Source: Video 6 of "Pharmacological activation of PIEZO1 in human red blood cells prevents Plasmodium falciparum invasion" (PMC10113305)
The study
The authors treat human red blood cells in vitro with chemical activators of the mechanosensitive cation channel PIEZO1 (Yoda1, Jedi2) and test which steps of the P. falciparum infection cycle, if any, are changed.

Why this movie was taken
It is the Yoda1 example, paired with a movie of mock-treated (DMSO) cells. Uninfected red cells were pre-treated with 5 µM Yoda1 for 10 min, washed three times and kept at 37 °C for 5 h. They were then mixed with purified late-stage infected red cells (3D7 strain), whose release of merozoites (daughter parasites) had been held back with the reversible inhibitor C2, then washed off. Single-panel live brightfield, 63× objective (NA 1.4), 37 °C, 5% CO2; no fluorescent marker. The printed clock runs from 0 to 157 s. Scale bar 2 µm. The file name carries no treatment label; it was matched by file order and the absence of cell numbers.

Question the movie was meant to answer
How do Yoda1-pretreated red cells and released merozoites behave when they meet?

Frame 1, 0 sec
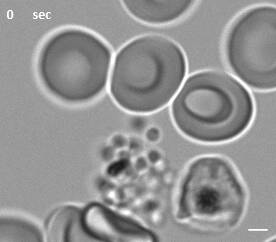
A schizont has just released its brood. About a dozen or more merozoites, each a little over 1 µm across, lie loosely clustered around a compact dark body, the haemozoin (crystallised haem from digested haemoglobin) left in the residual body. No host membrane encloses them, so egress came before the clock started, probably within seconds, since they have hardly dispersed. C2 is known to block the parasite kinase PKG, and washing it out lets mature schizonts rupture nearly together. The angular neighbouring cell, its pigment still gathered inside, is an infected cell that has not ruptured.

Free merozoites stay invasive for only minutes. In other work they attach, deform the host membrane, turn their apex toward it, form a tight junction and enter within tens of seconds; the host often then crenates temporarily.

Yoda1 opens PIEZO1, admitting calcium, which can activate the Gardos potassium channel and make the cell lose salt and water. The test is whether cells exposed to it hours earlier still support these steps. The nearby uninfected cells are smooth and dimpled, some cup-like, with no spicules, so no gross crenation persists, though volume and calcium cannot be read here. The nearest merozoites lie just short of a red cell; I see no clear attachment or entry yet.

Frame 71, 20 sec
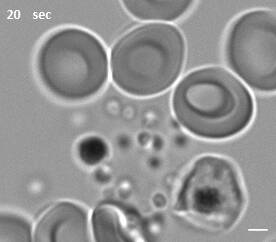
The merozoites are spreading out from the residual body and beginning to meet host cells. They have no flagella, so release forces, diffusion and flow probably carry them. By 6 s some lie against the lower rim of the middle red cell, and from about 15 s others reach the edge of its cup-shaped neighbour.

The strongest host response is in the tilted, folded cell. Its margin notches sharply at about 3 s, and from 4 to 6 s one merozoite sits in the notch with the host margin curving around it. By 7 s the margin is smooth and that parasite is no longer distinct, while the cell reorients with others alongside. A pit holding a parasite favours merozoite-induced deformation over tumbling. In other work such deformation lasts from under a second to several seconds, and entry itself takes about 10 s (PMC4344246), so this disappearance is too quick to read as invasion. No host has crenated.

The residual body is a sphere nearly 3 µm wide whose haemozoin caps a clear interior. Its round outline is already there in the first 2 s and is no wider at 7 s, so it is turning rather than swelling, and a membrane probably still encloses it. The neighbouring infected cell remains intact.

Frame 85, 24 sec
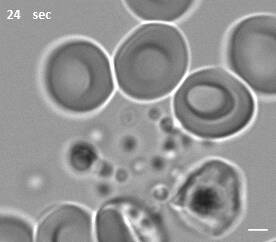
Merozoites are now collecting at host surfaces, but their contacts still look like brief encounters rather than committed invasion. Along the cup-shaped cell, the one or two parasites seen at 20 s have become a loose group of several, and by 24 s at least one appears to touch its lower margin. That margin stays smooth, so any adhesion is probably still weak. Another merozoite meets the middle red cell at 22 s and has lost that contact by 23 s, which suits low-affinity, reversible binding or a chance collision during drift.

The folded cell is the busiest host. Merozoites line its upper edge at 21–22 s, then it turns and shows more of its hollow face, with several parasites over it at 24 s. They may be attached there or merely overlapping in projection; I cannot confirm entry.

The residual body also turns, again exposing a clearer region beside its haemozoin. No host crenates, and the neighbouring infected cell stays intact.

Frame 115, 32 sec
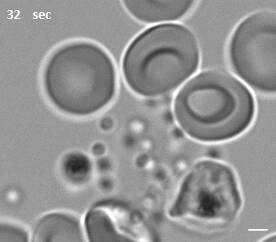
The merozoites are now holding longer contacts with hosts, though none has visibly gone on to invade. From 25 s, parasites gather in the cleft between the middle and cup-shaped red cells, and by 32 s some lie under the middle cell while others line the near side of the cup. Several seconds in one place suits weak surface binding, but the cleft could also simply trap drifting parasites. The parasite under the cup's lower margin has separated by 32 s, so that contact was reversible or never adhesive.

The middle cell tilts and parts from its left-hand neighbour. The neighbour rounds only partly: the side that faced the middle cell stays slightly flat, with a corner at its lower end. Contact may have set this shape and be relaxing slowly, or the cell may simply not be a perfect disc, so this is not evidence of prompt elastic recoil. The tilt might be merozoite pushing, but flow or loss of the neighbour explains it as well, and the margins show no deep indentation.

Parasites still overlie the folded cell's hollow face without clear entry. A few others linger by the turning residual body. No host crenates, and the infected cell shifts its outline without rupturing.

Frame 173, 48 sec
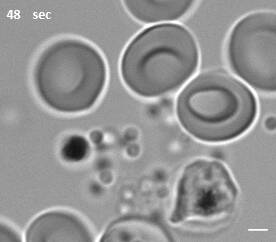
The cup-shaped red cell now gives the clearest sign so far of a host responding to a merozoite. A parasite reaches its lower left rim at 34–35 s, and at 36–37 s the margin folds inward around it, deep enough to take in almost the whole parasite; the outline is smooth again by 39 s. The pit is confined to the contact while the rest of the cell holds its orientation, which favours merozoite-induced deformation over tumbling. This pretreated membrane can therefore still bend deeply and recoil within about 3 s. The parasite does not enter: it is still on the outside of the same rim afterwards, fainter at 48 s as it blurs. In other work pits like this come before junction formation and can recur in waves (PMC4344246).

Another merozoite leaves the cup's lower side and drifts free, and from about 41 s a blurred one sits in the gap between the cup and the infected cell. The folded cell turns its hollow face upward, and from 41 s up to three parasites keep their places over it as it moves. That suits attachment more than chance overlap, though their height is unknown. Several merozoites stay near the turning residual body. No host crenates, and the infected cell remains unruptured.

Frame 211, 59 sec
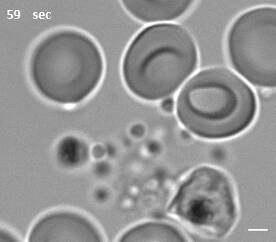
Two merozoites are now holding steady contacts while unattached parasites near the residual body keep shifting. The longer-lasting one is at the cup-shaped cell's lower left rim, where a parasite has stayed almost without a break since about 35 s and so through the recovery of the earlier pit. Some 24 s in place on a smooth rim points to adhesion that is not going on to entry; other work finds that merozoites that succeed begin to enter 9–13 s after first contact on average (PMC4344246). A second merozoite settles into the cleft between the middle and cup-shaped red cells by 52 s and is still there at 59 s. Adhesion would explain this, though the narrow gap could also wedge it. Neither host margin wraps around it.

The folded cell has turned and slid partly beyond the edge of the view. The parasites over its hollow face travel with it until about 54 s and are then carried out of sight, so their fate is unknown rather than lost contact being shown. Another parasite stays beside the part of its rim that remains visible.

Several merozoites still linger by the turning residual body. The infected cell rotates without rupturing, and no host crenates.

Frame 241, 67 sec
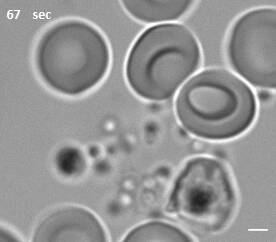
The merozoites are still sampling hosts through reversible contacts, and the parasite wedged in the cleft has let go of one of them. It leaves the cleft between the middle and cup-shaped cells by 62 s and shifts along the middle cell's lower margin, where it remains at or near the surface at 67 s. The cup therefore did not hold it firmly, although weak binding to the middle cell could persist. The merozoite at the cup's lower left margin remains the longest-lasting contact, about 32 s since 35 s, yet the membrane is not wrapped around it or clearly indented now. Another stays between the cup and the right-hand cell, moving through focus.

The isolated left cell keeps the corner that lay beside its contact with the middle cell. The corner has moved round the outline to the lower margin, as it would if the cell is turning in its own plane. A probable out-of-focus merozoite touches near it and drifts away by 62 s; the corner came first, so no parasite tether is needed to explain it.

I see no entry or crenation, and the turning infected cell stays intact.

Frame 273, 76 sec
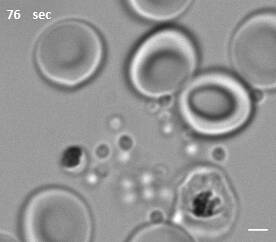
The merozoites have split into a mobile group that still samples hosts and a stationary one. Five or so near the infected cell's left side barely change position from 67 to 76 s while others wander several micrometres, so they have probably stuck to the glass or to each other and can no longer reach a host easily.

Among the mobile ones, the parasite under the middle red cell slips back into the cleft at 71–72 s. One lies against that cell's lower margin at 76 s, as if weakly held and sliding rather than anchored. Others drift toward the cup-shaped cell by 72–73 s. A parasite persists at or near its lower left margin, though with others crowding there I cannot be sure it is always the same one.

The left cell's corner persists and keeps moving slowly round its outline, with no parasite visible there. That fits a lasting asymmetry of a turning cell rather than a response to a merozoite.

The haloes at 76 s come from refocusing, not swelling. I see no entry, crenation or second rupture.

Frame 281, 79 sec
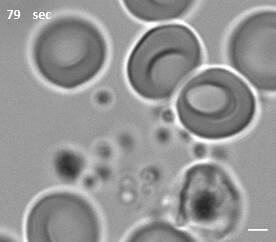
The mobile merozoites are still reaching hosts by what looks like undirected drift, and none has committed to entry. One free parasite travels nearly 3 µm in about 3 s, ending close to the left red cell. That distance is within what diffusion alone could give a body this small, so neither attraction nor active gliding is needed to explain it.

The left cell's corner stays sharp as the focus shifts between 78 and 79 s, so it is a real shape, and it was there before this parasite approached. The same shift separates the merozoites by height: most mobile ones change contrast, while several of the stationary group stay bright in place. They therefore probably sit in a different layer, which supports adhesion to the glass.

Parasites remain beside the cup's lower left margin without indenting or being wrapped by it. The one under the middle cell is no longer clear after refocusing, which is not evidence of entry. The infected cell's darker, creased look also coincides with refocusing, and its pigment stays inside.

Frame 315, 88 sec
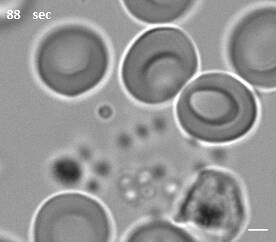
The left red cell and its visiting merozoite complete another contact without commitment. The parasite reaches the cell's lower margin by 82 s, changes depth as it moves around the edge, lies against the lower right side at 87 s and has separated by 88 s. The host neither dents nor wraps around it, so a weak bond or a chance collision fits. The cell's corner outlasts the contact.

Two merozoites beside the cup-shaped cell also drift away, leaving one faint parasite near its lower left margin. The stationary group is now better explained: at 82 s four of its members become sharp together while the red cells blur. They therefore share a separate layer, strengthening the case for glass adhesion.

The middle cell's dimple changes and gains a pale patch by 87–88 s as its outline rounds. Tilting explains this best, though a parasite above or below it is possible. The infected cell becomes more tapered, probably by turning or tethering, but keeps its pigment. I see no entry or crenation.

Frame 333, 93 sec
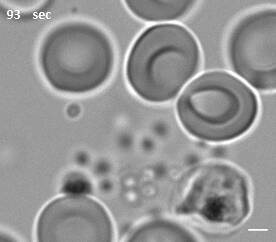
The unruptured infected cell is changing its outline, but turning explains this better than a coming egress. Its angular side shows a faint line leaving the shoulder at 91–92 s, and by 93 s a thin outline bows out beyond the dark, creased edge while the top becomes rounder. A similar thin lip, separated from the dark mass by a pale space, has lain along its lower side since the start, so a loose host membrane is probably coming round into view. In other schizonts the vacuole becomes rounder without swelling before rupture (PMC11731718). Its pigment stays compact and no merozoites leave.

The residual body drifts onto the lower left red cell by about 90 s and stays there without clearly denting it. A parasite persists at the cup's lower left margin, and another seems to enter the cleft by the right-hand cell at 91 s, then overlap that cell's edge.

The left cell's corner shifts further round its outline and softens, in keeping with a turning cell. I see no entry or crenation.

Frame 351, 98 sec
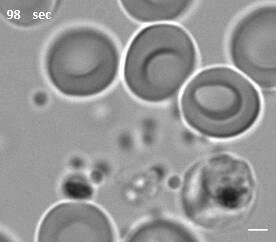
The cup-shaped red cell answers a merozoite contact a second time. Its lower left margin dimples into a pale, wrinkled patch at 96–98 s, just where a parasite had been resting on the rim, and is nearly smooth by the last frame. This brief, local change fits merozoite-induced deformation, so the Yoda1-pretreated membrane still buckles and recoils within about 2 s. A parasite has been seen at this rim almost continuously since about 35 s, though crowding at 71–79 s means it may not be the same one. It is still outside after the dimple, with no visible entry or crenation; repeated deformation without commitment is the notable result.

The infected cell turns so that its parasite mass sits to one side and, at 98 s, a smooth, thin outline encloses a clear space beside it. That space was already visible along one edge earlier, so reorientation of a loose membrane is the simplest reading and swelling is not shown. No merozoites leave, so egress has not happened.

The left cell's visitor drifts away, and its shifting dimple supports tilting. The residual body's contact below looks loose.

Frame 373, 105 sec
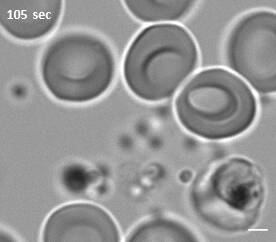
The infected cell shows no step toward rupture. Its outer membrane grows no wider between 98 and 105 s, while the parasite mass inside becomes more sharply rounded and sits to one side, leaving a pale crescent. That crescent is much paler than the uninfected cells, so it probably holds little haemoglobin. The mass may be bounded by the vacuole membrane, which in other work is often already rounded in schizonts held with C2 (PMC11731718), but turning also changes this view, and no merozoites leave.

The residual body lifts off the lower left red cell, confirming that the contact was weak. It turns together with the merozoites beside it, which swing from its upper side to its right flank, suggesting that some remain stuck to it or to one another. A free merozoite, probably the one seen between the two lower red cells at 100 s, drifts about 3 µm and seems to join them by 103 s, so dispersal is partly reversible.

Merozoites linger under the middle and cup-shaped cells, but the cup's rim stays smooth, so its earlier dimple led to no visible entry. No host crenates.

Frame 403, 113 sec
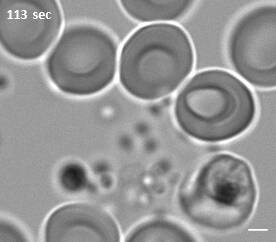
Merozoites are still touching the Yoda1-pretreated red cells without visibly entering. One stays in or near the cleft below the middle cell for the whole interval, and by 113 s a second sits beside it. A small pale patch then appears in that cell's lower margin, perhaps a shallow dent or a parasite overlapping the edge; one frame cannot decide. Another parasite is at this margin at 109 s and is clear of it by 110 s, so that contact was brief. The cup-shaped cell also loses its lower left neighbour by 110 s.

The infected cell is not progressing steadily toward rupture. Its side tapers at 107 s, fills out by 109–112 s and tapers again at 113 s, partly with focus. Changes that reverse like this support turning or a flexible, slack membrane rather than swelling. Its pigment stays inside.

The upper-left, left and middle red cells drift together and touch, without crenating. Two or more merozoites keep turning with the residual body, supporting adhesion.

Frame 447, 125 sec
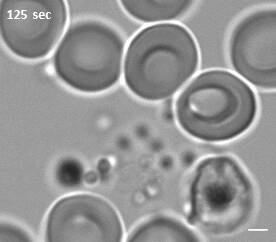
The merozoites are now visiting red cell surfaces from rim to face, still without visible entry. One stays at the left red cell's margin from about 115 s, shifting from its underside round to its left side by 125 s. Staying close while moving fits weak, sliding adhesion, and the host neither dents nor wraps around it.

The middle cell's pale patch moves across its lower face between 115 and 117 s and is gone by 119 s, so it was probably a parasite above or below the cell, not the dent I considered. A similar spot wanders over the lower left cell from 115 to 123 s; such mobility argues against an enclosed parasite. Another appears over the cup's hollow at 125 s.

The infected cell's broad side bulge narrows to a small knob by 117–119 s, then almost flattens, while the pale crescent shrinks. This supports a slack membrane folding as the cell turns. Pigment stays inside, so it has not ruptured. No host crenates.

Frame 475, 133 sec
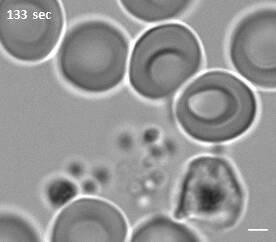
The merozoites are still sampling hosts reversibly, and this interval settles two earlier contacts against entry. The spot over the cup-shaped cell's hollow wanders from its left side to near its centre by 131 s and is gone by 132 s, so it was probably a parasite drifting or sliding across the face, above or below the cell. The left cell's companion separates by 127 s, returns to the margin at 128–129 s, then is lost by 132 s. That cell's dimple shifts and evens out meanwhile, most simply by tilting. The gap between the cup and the infected cell is occupied by a blurred merozoite, as it has been for most of the time since about 41 s, but the cup's rim stays smooth; trapping or settling at another depth could hold it there without binding.

The residual body drifts about 2 µm back to the lower left red cell. Three merozoites follow it while spreading apart, and a gap opens by 132 s. This suggests loose tethering or shared drift, weakening my case for firm adhesion.

The infected cell keeps its pigment and pale crescent, changing outline without rupturing. No host visibly crenates.

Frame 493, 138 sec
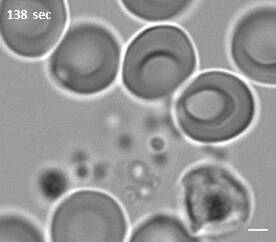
A merozoite meets the left red cell again, and the result resembles invasion without being convincing evidence of it. A bright parasite-sized spot reaches that cell's lower left margin by 136 s, and at 138 s it lies just inside the outline. The cell itself slides nearly 1 µm toward the spot, and free parasites at other heights look similarly bright, so the merozoite is probably above or below the cell. Entry in other work takes tens of seconds, and here the margin neither dents nor wraps. The cell's returning dimple suggests tilting.

A parasite reaches the cup's lower left rim by 136 s and stays close, while one or two remain between the cup and the infected cell. The rim stays smooth.

The group left of the infected cell now rearranges by about 1 µm within seconds, so my proposed firm adhesion to glass does not hold for all its members; settling near the glass fits better.

The infected cell shifts and turns without rupturing. No host crenates.

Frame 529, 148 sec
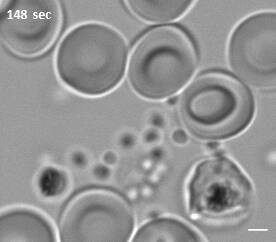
The merozoite at the left red cell has not invaded. The spot inside the outline at 138–140 s is outside by 142 s, returns to a briefly uneven margin at 143 s and is clear of the cell by 145 s. A parasite-sized spot touches the same side at 147 s, but by 148 s the host is smooth and round. This confirms overlap above or below the cell; the uneven margin could be a shallow dent or more overlap.

The cup-shaped cell has more persistent visitors. One parasite stays at or near its lower left rim from about 142 s, and refocusing at 148 s resolves two more, stacked between the cup and the infected cell. They may bridge the two surfaces by weak adhesion or simply be trapped. The rim shows no wrapping or clear indentation.

Elsewhere, merozoites are known to stay invasive for several minutes, so ageing alone need not explain the lack of entry; nor can this movie blame Yoda1. The infected cell turns and tapers, keeping its pigment. No host crenates.

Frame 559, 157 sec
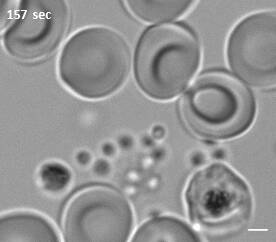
The merozoites end the recording as they spent it, touching the Yoda1-pretreated cells without visibly invading. The parasite at the cup-shaped cell's lower left rim lets go by 151 s, then drifts through focus to the infected cell's shoulder by 157 s. That contact was therefore reversible.

The stacked pair also separates: one parasite stays pressed against the cup's lower rim, looking flattened, while the other remains by the infected cell's tip. This rules out a lasting bridge between the cells but suggests some adhesion to the cup. Another parasite holds its place at the lower right cell's margin throughout. Neither host visibly wraps or dents, so commitment to entry is not shown.

The left cell's bright visitor departs and a slight corner returns; the middle cell tilts away. The infected cell rounds slightly but keeps its pigment.

Over 157 s, these hosts showed local, reversible deformations, without clear entry or crenation. One brood cannot show whether Yoda1 prevented invasion; that needs the DMSO comparison and counts across many ruptures.

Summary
In *P. falciparum* infection, a ruptured schizont releases short-lived merozoites that must bind a red cell, deform it, form a tight junction and enter. Egress had already happened by 0 s, when a dozen or more merozoites clustered around the pigmented residual body, a membrane-bounded sphere nearly 3 µm wide. By 6–20 s they had begun to reach Yoda1-pretreated hosts, probably by drift and diffusion. Many contacts lasted a second to several seconds and ended in separation, sliding or passage over cell faces. The cup-shaped cell had a parasite at its lower left rim almost continuously from about 35 s to 98 s.

Hosts showed brief local deformations: the folded cell at 3–6 s, with a merozoite seated in the pit, and the cup-shaped cell at 36–38 s and 96–98 s, each recovering within about 3 s. Parasite-like spots inside host outlines at 125 s and 138–140 s moved away, so they were overlaps. At 157 s about 15 parasite-sized bodies remained outside cells, some touching hosts. No clear entry or crenation was seen. The neighbouring infected cell turned, exposing a slack, pale membrane space, and never ruptured.

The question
The movie answers the question partly. Released merozoites meet Yoda1-pretreated red cells repeatedly, can hold on to them and can deform them strongly (4–6, 36–38 and 96–98 s), yet no entry was visible and none of these contacts was followed by crenation. In the paired DMSO movie, one of two cells labelled as invaded crenates by about 96 s and the other keeps a lasting indentation from about 56 s and becomes round by about 129 s. In other work, 3D7 merozoites invade at about half of their definite contacts, after 9–13 s of pre-invasion and about 10 s of entry (PMC4344246), so 157 s was long enough to see it. Attachment and deformation therefore still work here, and the failure probably comes later. Hidden entry is not excluded, especially by the parasites carried out of view on the folded cell at about 54 s. One brood per condition cannot show that Yoda1 caused the difference; that needs counts over many ruptures, with calcium, volume and junction markers.

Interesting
First, the cup-shaped cell was deeply pitted, recovered, and was dimpled again about 60 s later at a rim that nearly always held a parasite. A parasite that stays attached and deforms its host without entering may be failing to form a stable junction. Confidence is moderate for the long contact and low for the cause, because crowding at 71–79 s obscures identity. Imaging calcium at the contact and labelled junction proteins, in Yoda1 and DMSO cells, would test it.

Second, many merozoites stayed within about 10 µm of the egress site for 157 s, whereas free diffusion of such small bodies should spread them further. Weak mutual adhesion, glass contact or caging by red cells could retain them. Confidence is moderate. Three-dimensional tracking on non-adhesive glass, with killed merozoites as a control, would help.

Third, the left red cell kept a corner that began beside its flattened contact with the middle cell and moved round the outline from about 28 to 93 s as the cell turned, while the cup's pits recoiled within 3 s. Slow relaxation of contact-set shape, a pre-existing asymmetry or attachment to the glass could explain it. Confidence is high for the persistence and low for the cause. Pulling paired cells apart with optical tweezers, with and without Yoda1, would distinguish these.

